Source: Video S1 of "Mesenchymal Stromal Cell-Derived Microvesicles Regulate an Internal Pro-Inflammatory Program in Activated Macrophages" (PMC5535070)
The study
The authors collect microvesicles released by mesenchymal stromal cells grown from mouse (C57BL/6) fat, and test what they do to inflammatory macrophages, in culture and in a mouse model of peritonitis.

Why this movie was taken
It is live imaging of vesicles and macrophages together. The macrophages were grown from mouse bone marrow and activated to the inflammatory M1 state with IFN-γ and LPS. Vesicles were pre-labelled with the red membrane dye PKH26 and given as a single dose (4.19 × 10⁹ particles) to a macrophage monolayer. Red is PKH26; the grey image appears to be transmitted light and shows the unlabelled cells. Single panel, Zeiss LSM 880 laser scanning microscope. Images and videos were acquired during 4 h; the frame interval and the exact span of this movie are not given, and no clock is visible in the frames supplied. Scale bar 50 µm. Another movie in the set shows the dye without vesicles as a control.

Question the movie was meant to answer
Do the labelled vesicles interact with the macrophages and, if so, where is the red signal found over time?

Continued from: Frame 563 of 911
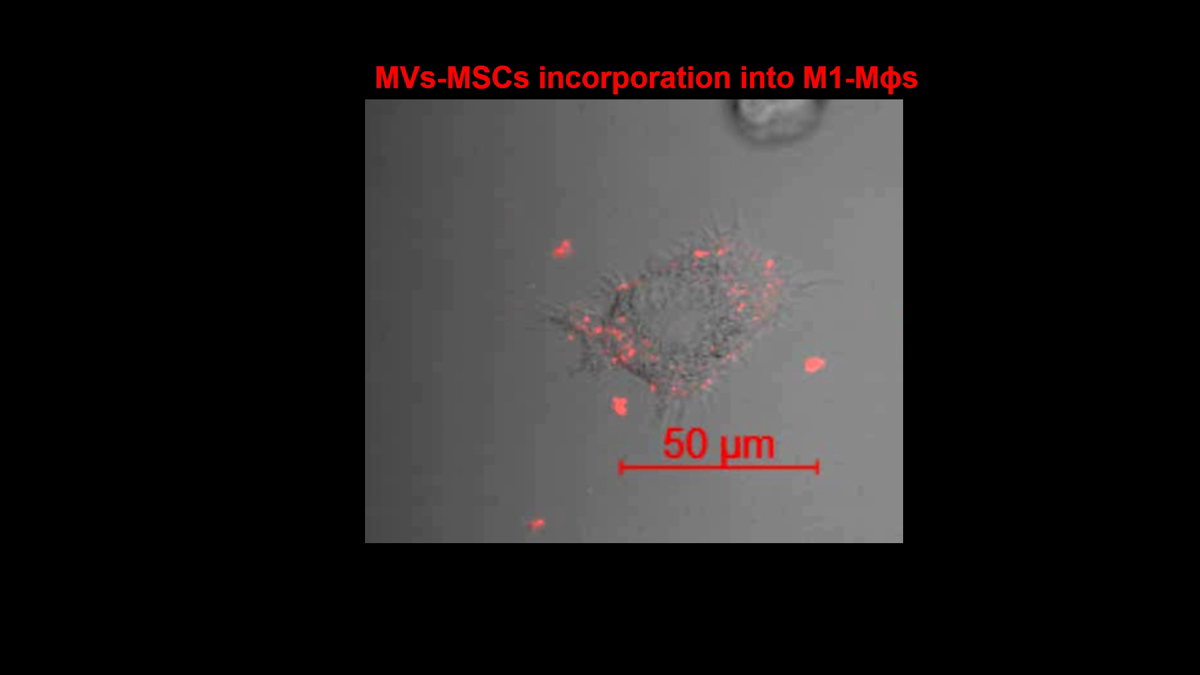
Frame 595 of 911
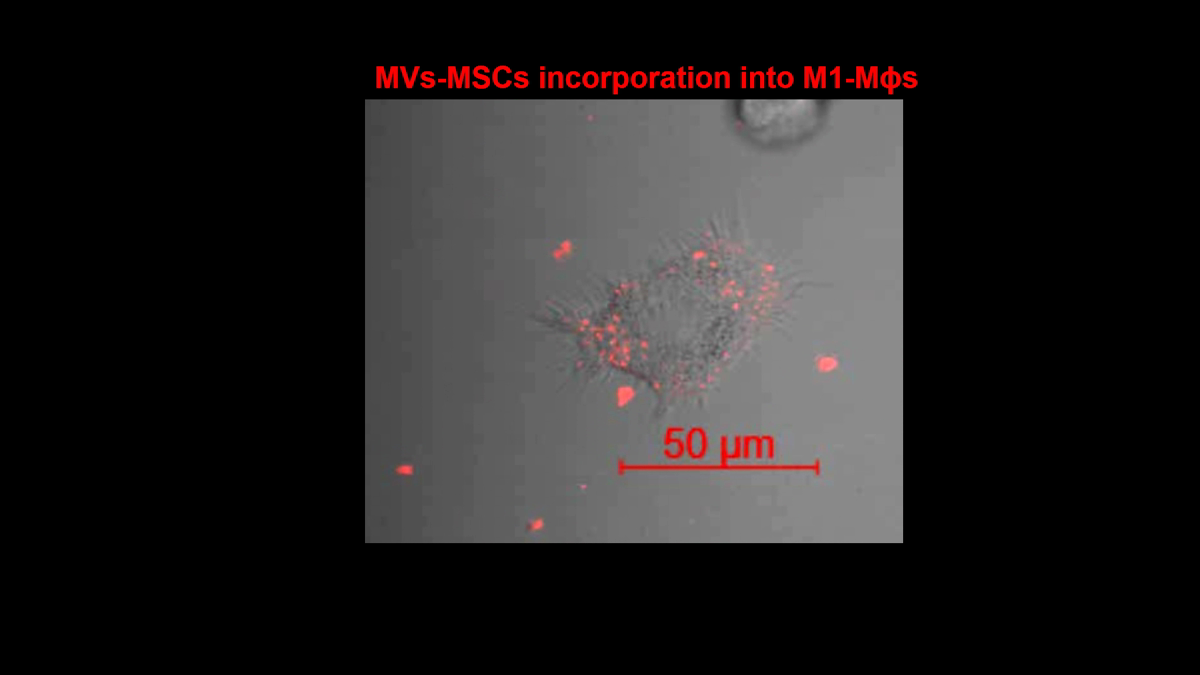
The macrophage now appears to be drawing in the large PKH26-labelled aggregate below it. The aggregate rounds up and moves about 3 µm closer, fastest at the end, while the adjoining cell edge stays nearly still. Two other off-cell clusters stay fixed, and the aggregate beside the opposite lamella drifts about 3 µm away before settling, so common flow or stage drift explains this poorly. Pull along a thin filopodium or retraction fibre is now more likely, though no link is resolved and contact is not yet visible.

Inside the cell outline, both label pools keep growing, each by about a quarter, and stay punctate. Near the left process, the partly joined patches resolve into more numerous distinct bright spots, so fusion there is not supported. In the opposite lamella, bright puncta also increase and stand out as an inner group beside the granular cytoplasm and an outer group along the border. Many small endosomes filling and shuffling locally would fit this. The presumed nuclear region stays clear.

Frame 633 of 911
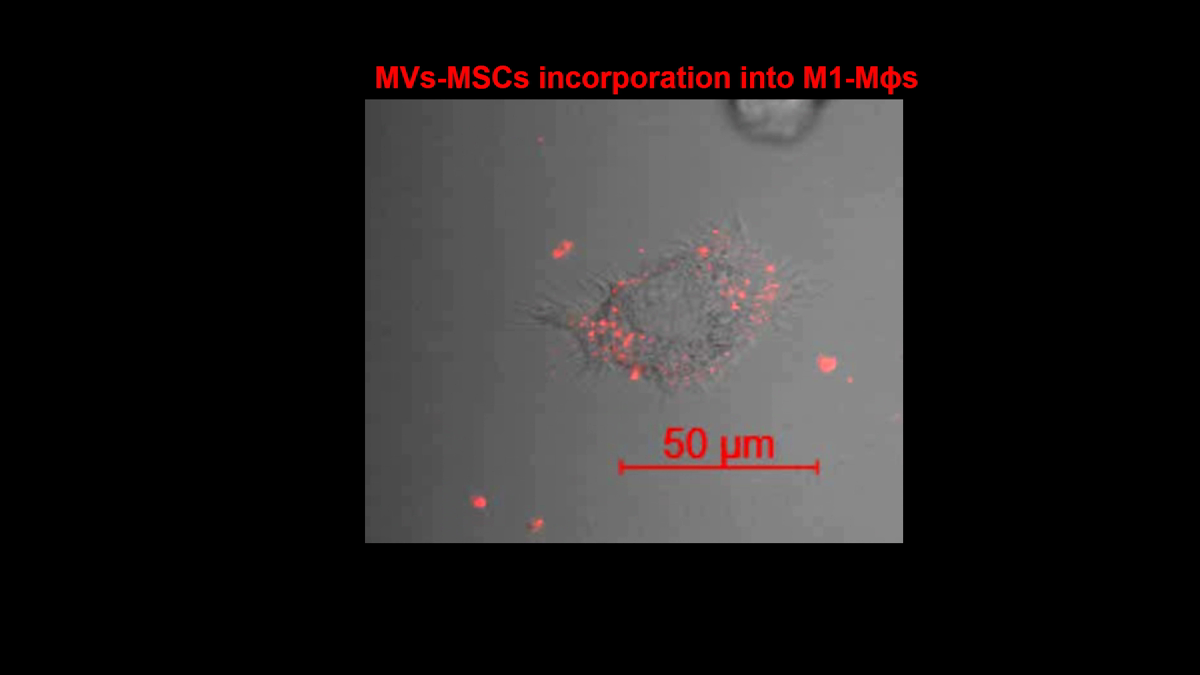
The macrophage has now brought the large PKH26-labelled aggregate into contact with its lower-left margin, completing a second capture like the earlier one. The aggregate advances about 6 µm, mostly in the first two-thirds of the interval, then stays against the border. The adjoining edge moves little. Three other off-cell clusters stay fixed, and a fourth drifts about 20 µm in a different direction, so pull by a shortening projection is the better explanation, though no link is resolved.

The aggregate dims to about half its brightness and less than half its area as it reaches the cell, then partly recovers once it rests against the border. That rebound suggests it shifts in height as it is brought in, passing briefly out of focus. Its visible area remains smaller than before, which compaction or fragment loss could explain, so piecemeal engulfment is not shown. The cell's lower tail retracts too, probably by actomyosin contraction.

A PKH26 line re-forms along the upper-left border, then partly breaks up, suggesting repeated vesicle gathering or ruffling at that edge. Puncta persist on both sides of the presumed nucleus, which stays clear, consistent with retained endosomes.

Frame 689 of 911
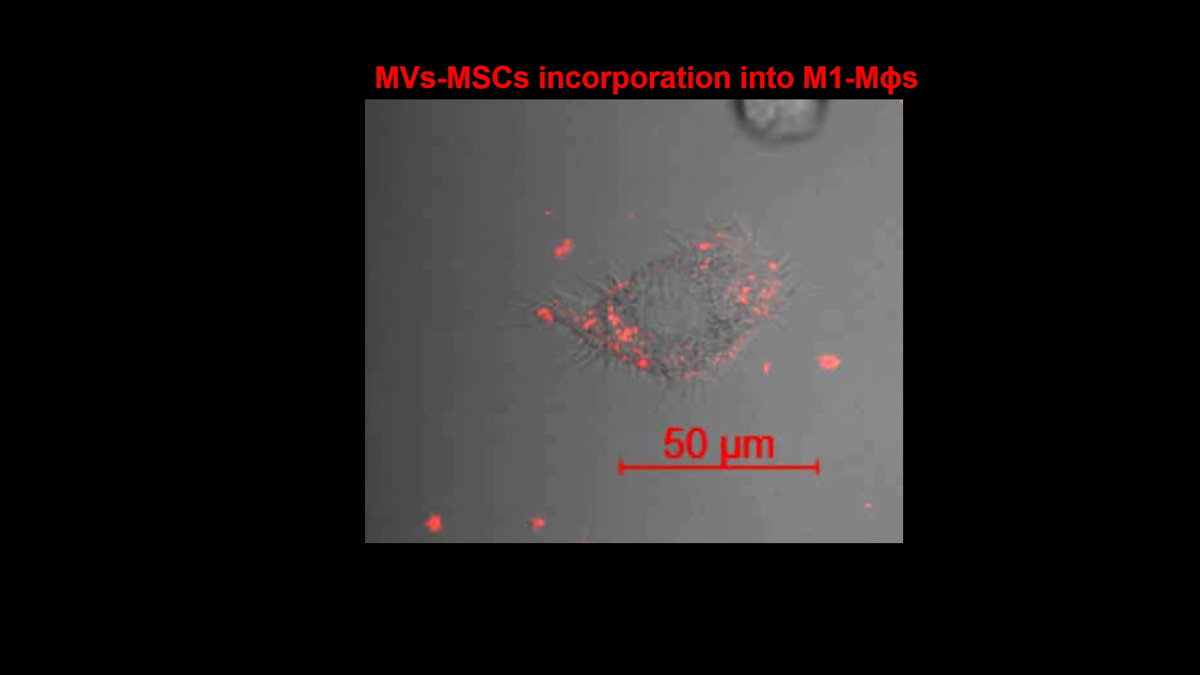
The macrophage catches a vesicle cluster, or dye aggregate, that drifts into its left process, showing a second way label reaches the cell: delivery by flow, then adhesion. The PKH26 particle travels about 40 µm, dims as it passes out of focus, then reappears at the process tip, where it slows abruptly and moves only about 1 µm in the final step. Another free aggregate near the lower field border drifts in a similar direction, so medium flow probably brought this one in. Its sudden slowing amid the fine projections suggests surface receptors or sticky filopodia hold it, though engulfment has not been shown.

The aggregate captured earlier at the lower-left margin stays compact and moves about 3 µm inward. The lower edge retracts about as far, so the aggregate is still retained at the border, with no added evidence of uptake.

Nearby puncta regroup into brighter patches against the edge of the presumed nucleus, which stays clear. Endosome clustering would fit, but similar patches have dispersed before.

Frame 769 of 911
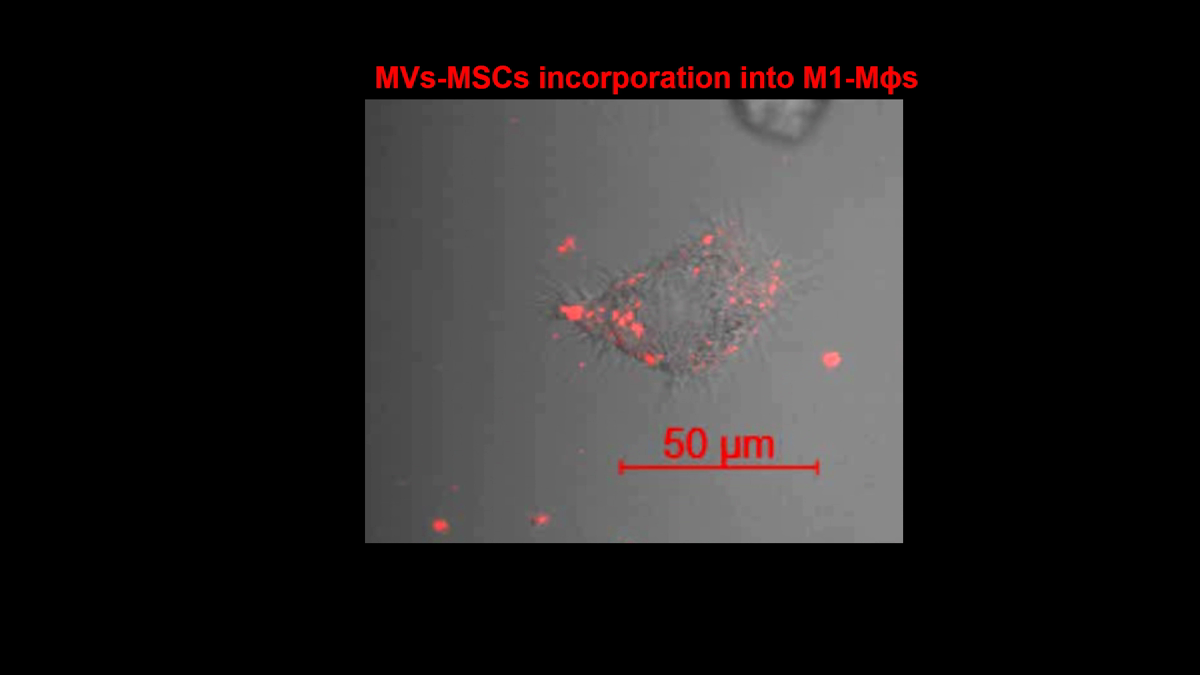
The macrophage is retracting its left process with the newly caught vesicle cluster still attached, so this particle is firmly held. The PKH26 cluster moves about 7 µm inward, a little faster in the first half, and the process tip shortens with it, probably by actomyosin contraction. It more than doubles in area as it comes, as if joined by more label, either new particles or bound ones packed together. It stays at the tip, so engulfment remains unproven.

Below the process, a small particle lies in line with the end of a thin fibre, which briefly reaches almost to it, and then advances steadily by about 10 µm while the nearby edge moves only about 2 µm. That is strong evidence for reeling along a filopodium or retraction fibre.

Deeper in the cell, one bright punctum beneath the upper edge moves about 3 µm inward to the rim of the presumed nucleus in mid-interval and stops there, while the spot on the border above it hardly moves. Edge retraction cannot explain that, so it is the clearest single case of inward transport so far; an endosome or phagosome carried along microtubules would fit, although one view cannot exclude a surface particle.

The aggregate at the lower-left margin remains compact. Puncta beside the presumed nucleus near the left process shift inward largely with the contracting margin, and the nuclear region itself stays clear.

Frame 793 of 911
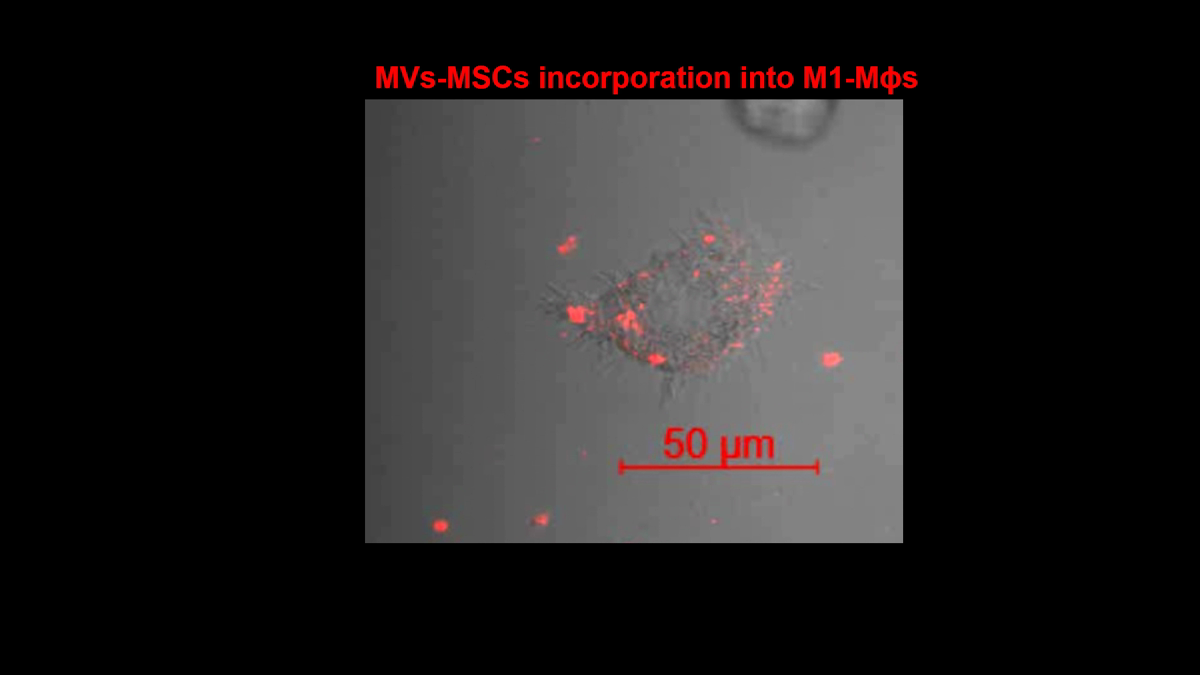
The macrophage mainly holds what it has captured, while the label-bearing compartments beside the presumed nucleus pack more closely together. Near the left process, separate PKH26 puncta draw into one compact, partly joined patch, mostly toward the end of the interval. Endosomes clustering or fusing would fit, but similar patches have dispersed before, and overlap in depth could look the same.

The left margin still contracts slowly. The cluster on the process and the aggregate at the lower-left margin each shift only 1–1.5 µm inward and stay at the border, so both are retained without new evidence of engulfment. Of two small particles below the process, one moves about 2 µm inward, slightly more than the neighbouring cluster, consistent with slow reeling. The other hardly moves and then disappears before reaching the body edge, so detachment or loss of focus is as plausible as capture.

Puncta in the opposite lamella reshuffle locally, and the presumed nuclear region stays clear.

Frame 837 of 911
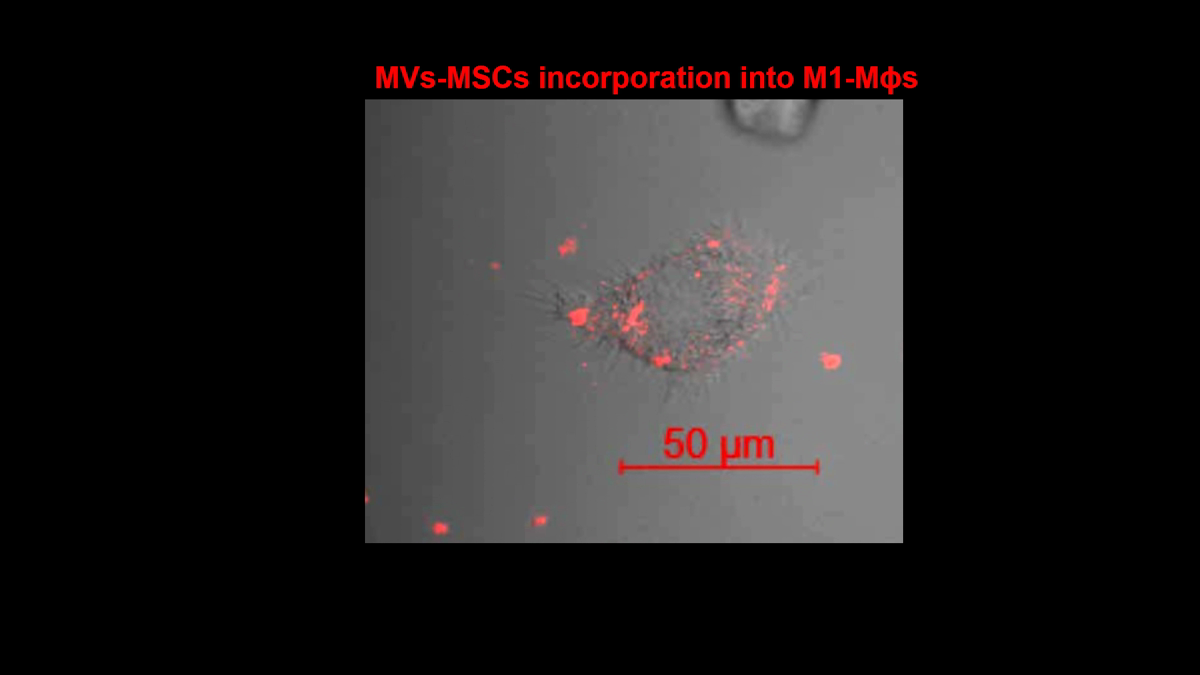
The macrophage probably keeps gathering its vesicle-bearing compartments beside the presumed nucleus, where they now stay together better than earlier patches did. Near the left process, the PKH26 patch briefly loosens into separate spots, then rejoins early in the interval as an elongated, branched cluster along the nuclear border and largely keeps that form. It shifts about 1 µm toward the nucleus while the cluster on the process moves slightly less. Late endosomes and lysosomes gathering along microtubules would fit, although the lower-left margin moves a similar distance and no lysosomal marker is present.

In the opposite lamella, the outer puncta draw into brighter, partly joined patches along the border, while an inner group stays separate. The small punctum that moved inward earlier now stays almost unmoved at the rim of the presumed nucleus, about 5 µm inside the upper border, consistent with retained internal label, though a surface particle could look the same.

Both large captured clusters remain at the margin without clear engulfment, and fine projections extend further from the left process, suggesting continued probing.

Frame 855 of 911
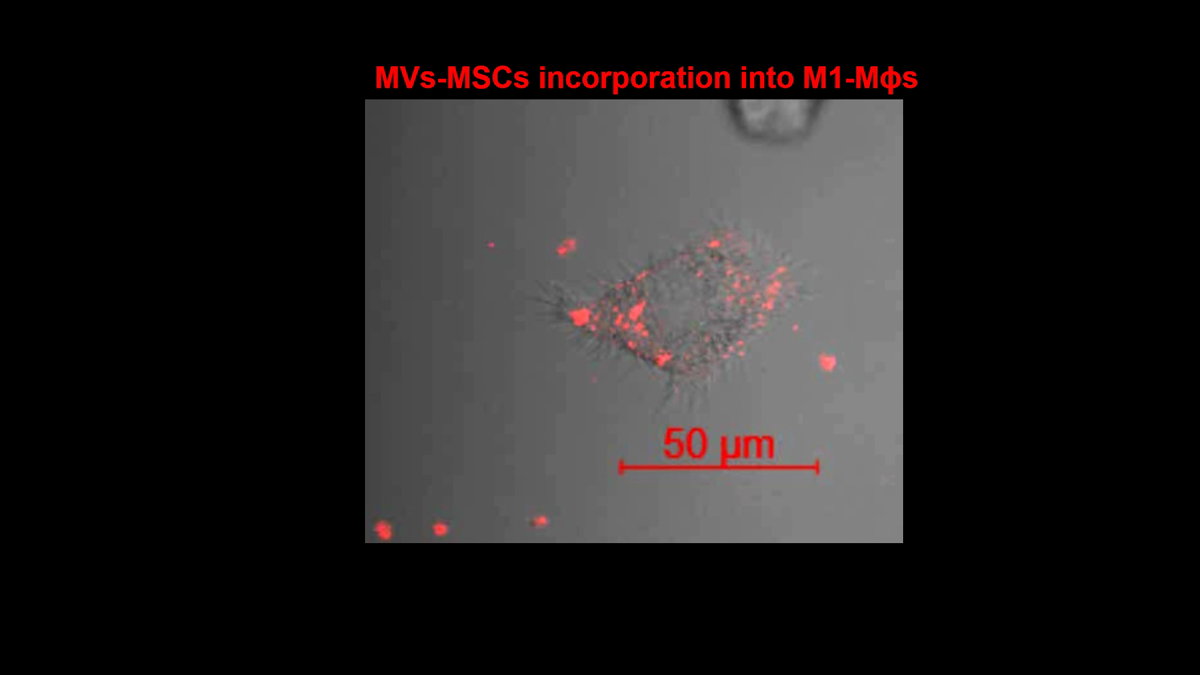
The macrophage redistributes its retained label locally, and the gathering I described beside the presumed nucleus proves only partly stable. Near the left process, the branched PKH26 cluster loosens over the first half of the interval into one compact body against the nuclear border and several separate round puncta, which then persist. The process and its large cluster hardly move, so edge retraction does not explain the break-up. Endosomes separating after transient clustering would fit, as would a small focus shift. In the opposite lamella, the joined outer patches likewise resolve into distinct spots, while inner ones become rounder and brighter.

Both large captured clusters stay at the margin. Of the two small particles below the process, one disappears near its projections and the other advances only about 1 µm, so capture remains uncertain. A new particle beyond the opposite lamella persists with about 1 µm of movement, perhaps held by a fine projection. A free aggregate drifts about 9 µm without approaching the cell, consistent with flow. The presumed nuclear region stays clear.

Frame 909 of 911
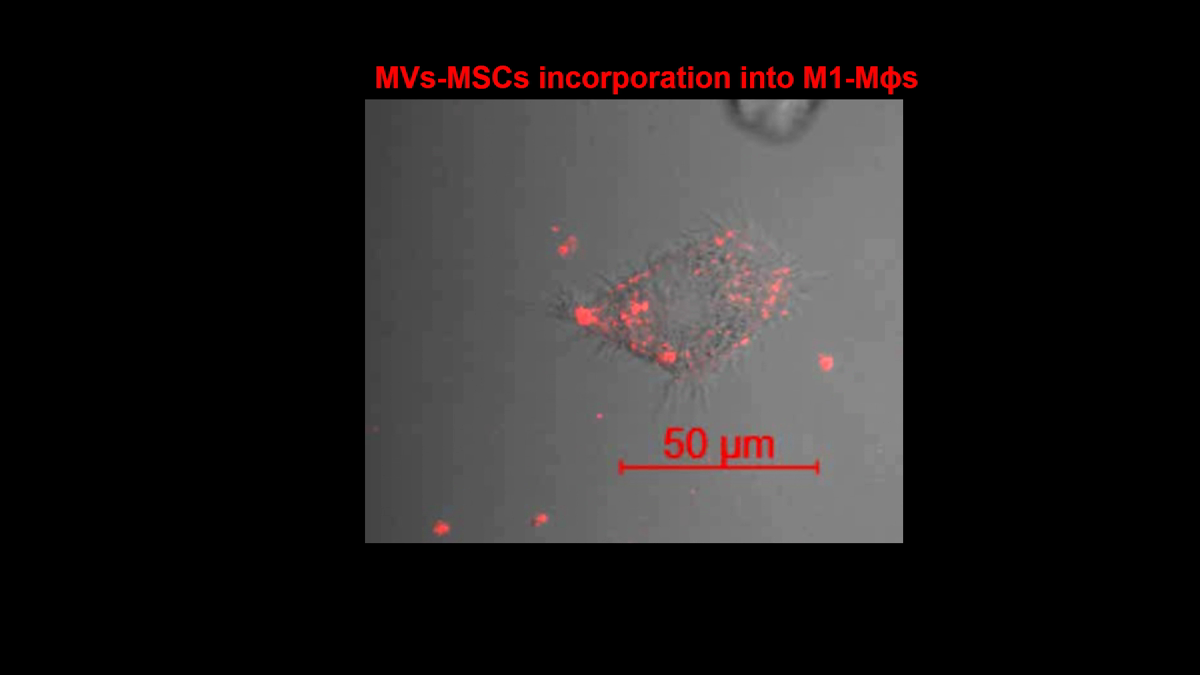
The macrophage ends the movie still gathering label at its edge. The small PKH26 particle beyond the opposite lamella moves about 4–5 µm inward and reaches the border, while nearby border puncta hardly shift. This supports my suggestion that a fine projection held it, although no link is resolved.

Near the left process, the compact PKH26 body against the presumed nucleus breaks into smaller, partly joined spots, mainly in the last third of the interval. Endosomes repeatedly clustering and separating would fit, as would surface particles shifting through focus. The process cluster and the lower-left aggregate move only about 1–1.5 µm inward and stay at the margin, probably carried by slow contraction. One off-cell cluster drifts out of view while others stay fixed.

Overall, the macrophage binds, draws in and retains label, with probable partial uptake into cytoplasmic puncta. The presumed nuclear region stays clear. Without optical sections or endosome and lysosome markers, the movie cannot prove internalisation or show cargo delivery.

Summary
The M1 macrophage captures PKH26-labelled MSC microvesicles at its edge, draws them in and retains label. No clock is visible, so times are frame numbers. At frame 1, puncta line its long process and dot the opposite lamella. By frames 47–161 it brings a large cluster to its body, probably by filopodial shortening or actin retrograde flow. Between frames 251 and 365 that cluster splits, and separate faint puncta come up inside the border, the first sign of probable uptake. Labelled area over the cell goes from about 20 µm² at frame 1 to 66 at 233, stays near 55–70 until 467 while marginal label disperses into small puncta, then climbs to 129 by 563 and 209 at 909, including clusters held at the edge. Aggregates stuck to the substrate keep their brightness, so this is a real gain. Puncta gather and separate on both sides of the clear, presumed nuclear region. A second aggregate reaches the margin by frame 633, and a drifting one sticks to the process by 689; both remain at the edge at 909. Off-cell clusters also persist, so capture is incomplete.

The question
The movie answers the question partly. Interaction is clear: label lines the cell edge, moves with retracting margins by frame 233, and is drawn in at frames 47–161 and probably 563–633. Location is clear in outline: the signal goes from mainly marginal (frames 1–251) to marginal plus cytoplasmic puncta (365–909), sparing the presumed nucleus. One punctum moves about 3 µm to the nuclear rim (frames 717–747) while the border above it stays still, the best case for internal transport. The title's "incorporation" is supported but not proven, because this view cannot separate vesicles inside the cell from those on its upper surface. The vesicle-free PKH26 control movie shows essentially no dye signal on or off its cells, which argues against carried-over dye, if it was prepared and displayed alike. Dye particles can otherwise pass for vesicles (PMC12087298). A third movie with labelled vesicles shows many cells gaining puncta, one with a ring of them around its nucleus by the end, so this cell is not unique.

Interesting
First, the cell may sort particles by size. Small puncta spread over the cytoplasm, while the two later large aggregates stay compact at the margin; the earlier one split only after a delay. Large clusters may need breaking up before engulfment. Confidence is low to moderate. Size-fractionated vesicles, z-stacks and a surface quencher would test it.

Second, fine projections seem to reel in particles. One slides along a visible fibre to the margin (by about frame 290), and another advances about 10 µm from a fibre's end while the edge moves about 2 µm (frames 689–769). In other work, macrophage filopodia held surface-bound bacteria but could not displace them without a lamellipodium (PMC3791455), so the particles reeled in here are probably loose, and stuck ones are left behind. Confidence is moderate. An actin reporter, with formin or myosin inhibition, would test it.

Third, the opposite lamella fills with label, about 4 to 38 µm² between frames 389 and 629, without any large capture there. At first, label near the left process falls as this rises, so transport across the cell is possible, but direct binding of small vesicles is simpler. The gain is fairly certain, its source a guess. Photoconverting label on one side would test it. The cell itself hardly migrates: relative to stuck aggregates its nuclear region shifts only about 2–3 µm, so migration explains little of this redistribution.

